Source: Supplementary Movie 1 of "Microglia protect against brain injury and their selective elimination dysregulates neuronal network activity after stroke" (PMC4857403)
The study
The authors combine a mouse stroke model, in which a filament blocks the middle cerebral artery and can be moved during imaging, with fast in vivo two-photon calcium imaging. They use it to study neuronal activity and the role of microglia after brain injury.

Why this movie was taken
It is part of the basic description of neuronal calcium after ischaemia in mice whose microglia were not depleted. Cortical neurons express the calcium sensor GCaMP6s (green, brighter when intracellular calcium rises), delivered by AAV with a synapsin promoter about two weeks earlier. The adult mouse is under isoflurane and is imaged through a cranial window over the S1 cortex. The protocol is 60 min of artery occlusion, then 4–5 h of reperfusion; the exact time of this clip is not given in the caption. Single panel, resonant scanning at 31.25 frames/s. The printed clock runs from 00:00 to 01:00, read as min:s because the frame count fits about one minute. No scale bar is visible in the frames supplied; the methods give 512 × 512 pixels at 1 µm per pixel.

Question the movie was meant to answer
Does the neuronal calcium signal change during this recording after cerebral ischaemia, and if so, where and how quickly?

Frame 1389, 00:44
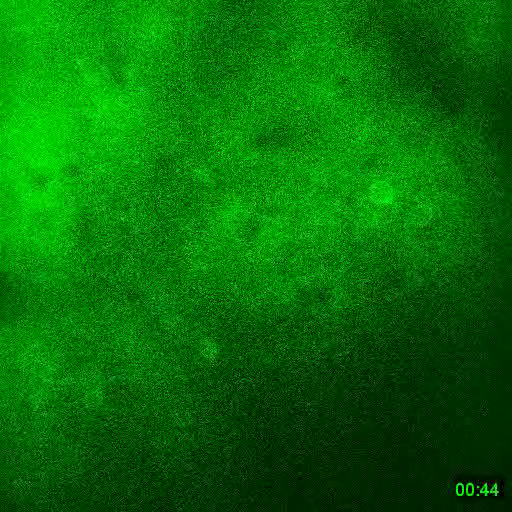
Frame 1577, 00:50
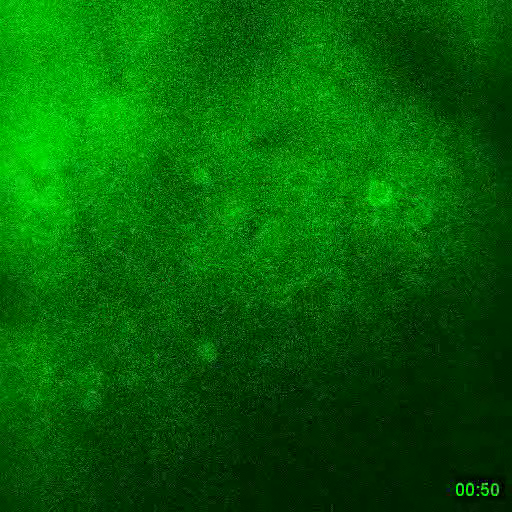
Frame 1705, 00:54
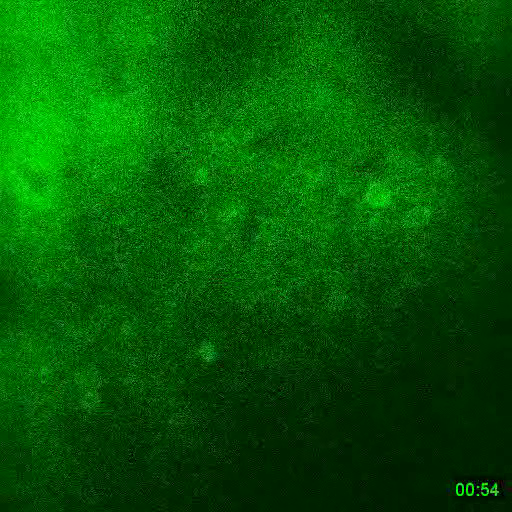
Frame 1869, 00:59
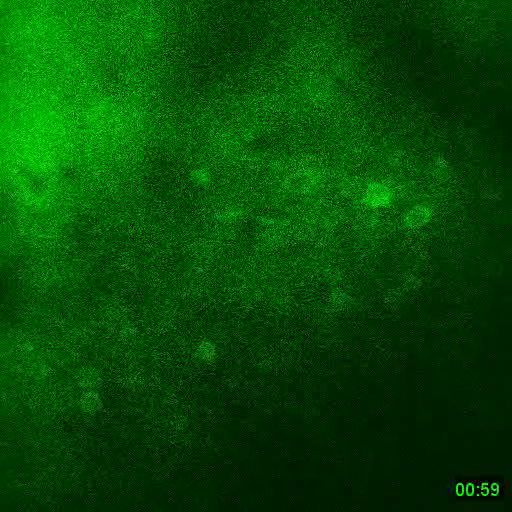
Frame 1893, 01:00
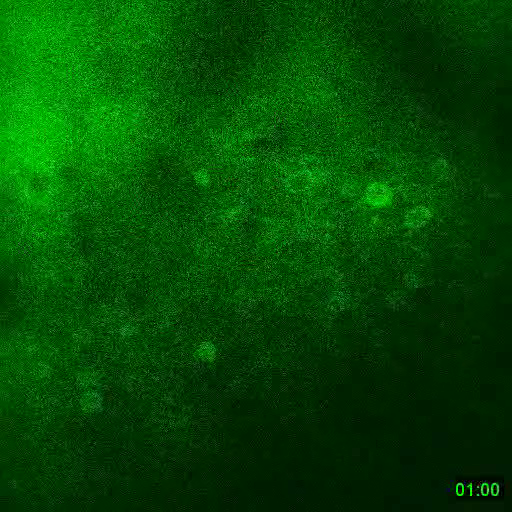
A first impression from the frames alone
The late fall starts almost together across the patch instead of following the wave's path. Seen: recruitment was strictly sequential over about 5 s, but the faster fall from about 00:46 begins nearly together in most of the tissue, with the entry corner ahead and the bright edge zone well behind, although that zone was recruited only one to two seconds after the corner. Established: if each site recovered after a fixed time, the fall should retrace the front. Inference: recovery may be gated by something shared, such as returning blood flow, oxygen or glial potassium uptake. Part of the fall could instead be optical (blood absorption, scattering after swelling, focus). Saturated sensor in the bright zone could delay its apparent decline.

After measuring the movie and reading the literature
Early calcium recovery only partly retraces the wave
In one recording, a wave of nerve-cell calcium crossed a patch of injured mouse cortex in about 4 seconds, and the start of its fall about 40 seconds later did not follow the wave's order across the whole patch, but within each half it often did, and it was not simultaneous.

What went against the claim comes first. Across the whole field the late fall does not retrace the wave: outside the bright zone and entry corner, the later-recruited site fell later in only 134 of 441 block pairs at the 80% level. But split the field and the order returns: 97 of 138 pairs in the upper half, 88 of 148 in the lower. In the lower half, with brightness allowed for, the slope of fall on arrival is 0.74-0.85 with intervals that include the +1 of a fixed-duration event. The negative whole-field slope (-0.40 to -0.85) is therefore a difference between regions, and becomes about zero once brightness is included.

The biology is an ordinary spreading depolarization. A smooth oblique front fills the neuropil with calcium between about 5.5 and 9.3 s, the signal holds, and it falls from a median of 46.5 s. That fall is not nearly simultaneous: breaks span 43 to 50.5 s, and fall times have a standard deviation near 2.8 s against 1.2 s for arrival, reproducibly between odd and even pixels. On coarse blocks at 90% the excess is small.

Two regional exceptions have partial optical explanations. Noise variance collapses in bright pixels, so the bright zone's plateau is compressed; an approximate correction and a late log-slope test leave a lag, likely real but unproven. The entry corner's lead is mostly an earlier darkening centred on a dark band like a vessel shadow; no dye confirms dilation. Drift has no step at 46 s and cells gain contrast, so defocus is a poor main cause.

The KCl event shows why the short clip matters. Below its vessel the early fall also ignores arrival (123 of 408 pairs at 80%), yet its tail follows it (363 of 408 at 30%). The ischaemic clip stops before that stage in 380 fine blocks. I make no contrast between ischaemic and healthy tissue.

The paper plots the decay for single cells in Figs 2e, 4a and 5b without a spatial order in what was read. Supplementary Fig. 11C shows the field potential recovering long before calcium, and traces converging before they fall, which leaves a shared late process possible. Local control of recovery is known in outline: PMC3137632, and a model, PMC3743836.

Seen: timing, brightness dependence and band darkening in one ischaemic and one KCl event. Untested: every cause, including the shared gate. A vessel dye, a red reference, a lower-affinity sensor and the remaining minute of recording would decide.

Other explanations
1. Shared gate (reflow, oxygen, potassium uptake), the first reader's inference (about 10%). FOR: brightness-adjusted whole-field slope near 0; Supplementary Fig. 11C shows seven KCl calcium traces converging on a shared shoulder before falling, though its frames look saturated. AGAINST: break 5-95% is 7 s, wider than the front; lower-half slope 0.74-0.85. Nothing measured tests the gate.
2. Fixed local duration, retracing the front, masked by brightness and vessels (raised to about 20%). FOR: lower-half partial slopes include +1, within-half pair majorities, KCl tail. AGAINST: whole-field and excluded-set partial intervals exclude +1; 134 of 441 pairs at 80%; KCl late slopes exceed 1 (2.25-3.5), so duration would not be fixed there.
3. Display/detector compression or sensor saturation (contributor to the bright-zone lag, about 60%; sole cause of that lag about 20%). FOR: temporal variance peaks near 370 at 135 grey and collapses to 106 at 210. AGAINST: lag survives a noise-based linearisation (final 0.69) and a late log-slope test at 154 grey; that correction assumes shot noise and is distorted by video compression.
4. Vessel dilation or shadow for the corner's early decline (about 65% for that piece). FOR: centred on an existing dark band, 20 s before the general fall. AGAINST: no dye; the KCl vessel block returns near baseline, so real early recovery or a reversible shadow is possible.
5. Focus or bulk motion as main cause (about 10%). Drift about 6 px, steady, no step at 46 s; somatic contrast rises 0.030 to 0.057. Slow depth shift not excluded.
6. Uniform dimming or bleaching (under 5%): rates differ by site; one soma ends at 171 grey with neuropil at 103.

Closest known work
Nearest opened: PMC3137632 (keyword passages), in vivo two-photon photothrombosis. It states that recovery of penumbral dendrites after SD depends on nearby flowing capillaries and available energy. Same: local control of recovery. Differs: dendrite shape over minutes, not calcium over seconds.
PMC3743836 (keyword passages): CSD model in which oxygen and vessel calibre set recovery time; simulation, no calcium map.
PMC13461163 (keyword passages): two-photon neuronal calcium during MCAO SD with duration at half maximum; no spatial order of recovery in the passages read.
PMC8504421 (keyword passages): two-photon flow and field potential in endothelin stroke; no calcium decay map.
PMC9266990: opened, no keyword match.
Takano 2007 is cited within PMC3743836 and was not read.
Left as new: only a block-wise comparison of calcium fall and arrival times in one ischaemic and one KCl SD.

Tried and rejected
Rejected: "almost together". Withdrawn from my first draft: that later sites truly fall earlier; the negative slope is between halves, and positive order appears within halves. Also withdrawn: that the KCl relation is lost below the vessel; only its early fall is, the 30% level follows arrival in 363 of 408 pairs, although finer blocks gave a weaker rho 0.33. Ischaemic-versus-KCl contrast: not made, because the ischaemic clip ends before the tail, vessel position and arrival are confounded, and 11% of KCl plateau pixels are at or above 250. Linearisation did not remove the brightness association. Full half-decay map: censored. Microglia-depleted KCl movie: weak wave only, no decay map. Ten searches found no map of calcium off-times.

